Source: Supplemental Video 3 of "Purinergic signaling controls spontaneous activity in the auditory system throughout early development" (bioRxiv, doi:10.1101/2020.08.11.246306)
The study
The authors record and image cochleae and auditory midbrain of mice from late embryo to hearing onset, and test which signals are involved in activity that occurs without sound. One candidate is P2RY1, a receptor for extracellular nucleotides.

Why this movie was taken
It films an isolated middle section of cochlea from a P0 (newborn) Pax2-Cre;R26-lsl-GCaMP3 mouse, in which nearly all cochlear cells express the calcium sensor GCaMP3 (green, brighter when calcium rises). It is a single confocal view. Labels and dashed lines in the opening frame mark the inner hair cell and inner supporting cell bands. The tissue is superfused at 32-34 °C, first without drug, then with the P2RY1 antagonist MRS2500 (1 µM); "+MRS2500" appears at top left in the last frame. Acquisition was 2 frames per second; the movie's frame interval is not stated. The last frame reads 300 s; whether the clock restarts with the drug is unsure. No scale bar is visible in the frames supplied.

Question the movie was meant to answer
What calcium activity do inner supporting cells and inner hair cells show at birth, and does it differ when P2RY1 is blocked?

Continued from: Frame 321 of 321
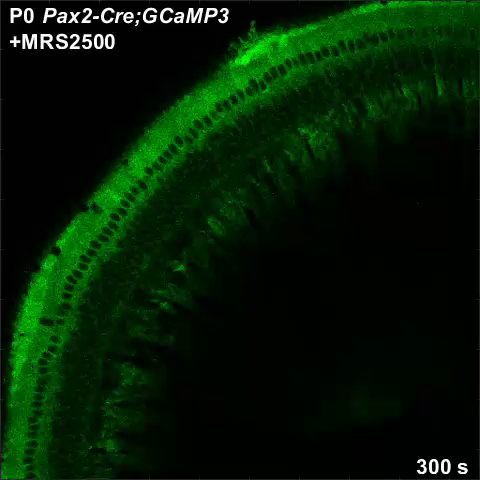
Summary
The newborn cochlea makes its own coordinated calcium activity without sound. Supporting cells beside the inner hair cells fire local bursts, probably when released ATP acts on P2RY1 and empties calcium stores. The resulting potassium release probably depolarizes hair cells, although neither ATP nor potassium was measured. Small supporting cell events peaked at about 29, 30, 39, 48, 76 and 79 s. Large bursts, about ten to sixteen hair cells long, began at about 44 s, 88 s (same stretch), 101 s, 105 s and 111 s, the last three at different sites. Most crossed Kölliker's organ within one to two seconds and faded over several seconds, first beside the hair cells and last at the medial border. Calcium also rose at hair cell medial edges, often fifteen or more cells beyond the patch, and in lateral cells. MRS2500 is labelled from 113 s, during the last large burst. Five tiny supporting cell events followed by 137 s, then none to 300 s. Hair cells still brightened singly or in scattered groups, rarely until about 220 s and several times more often afterwards.

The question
At birth, supporting cells fire recurring local bursts, and inner hair cells brighten in long runs with the large ones (frames 65-70, 109-115, 122-133). With P2RY1 blocked, supporting cell events shrink (frames 138-158) and then stop, and long hair cell runs are absent, leaving isolated hair cell events (frames 158-321). The movie clearly shows a difference, and the delayed, graded loss fits the drug washing in. It answers the causal question only partly: this is one cochlea, without washout or vehicle control. Supplemental Video 2, apparently the same cochlea without drug, keeps firing supporting cell events throughout 150 s, which makes simple rundown less likely. Hair cell rims may include phalangeal cells, and one image per second does not fully resolve the order of the two cell types.

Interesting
1. Hair cell calcium spreads far beyond the active supporting cells, and sometimes mostly one way (101-103 s). At 88 s distant hair cells rise while the visible patch is still tiny. In live mice, activity also runs along up to about 20 hair cells faster than the supporting cell wave and without calcium in the phalangeal cells between [PMC11695946]. Potassium or electrical coupling may carry the signal. I am confident of the spread, not its cause. Faster imaging with a hair-cell-specific sensor, potassium recording and gap junction block could test this.

2. Single hair cells stay active under MRS2500, and their events rise from one to three per 20 s (140-220 s) to about ten (220-300 s). This matches the potassium buildup and uncoordinated firing reported under P2RY1 block at older ages [PMC7015667]. The delayed rise is clear; that these are hair cell spikes is likely but unproven. Patch recording with L-type calcium channel block, separate P2X block, and potassium measurement would help.

3. Lateral cells join each large burst after the supporting cells beside the row, and fade at a pace between those cells and the medial border. Elsewhere, supporting cell waves act on outer hair cells through P2X3 receptors [PMC6484507], which might add such a delay. The late start is clear, the cell types uncertain. Pillar- or outer-hair-cell-specific sensors and focal ATP puffs could distinguish these.

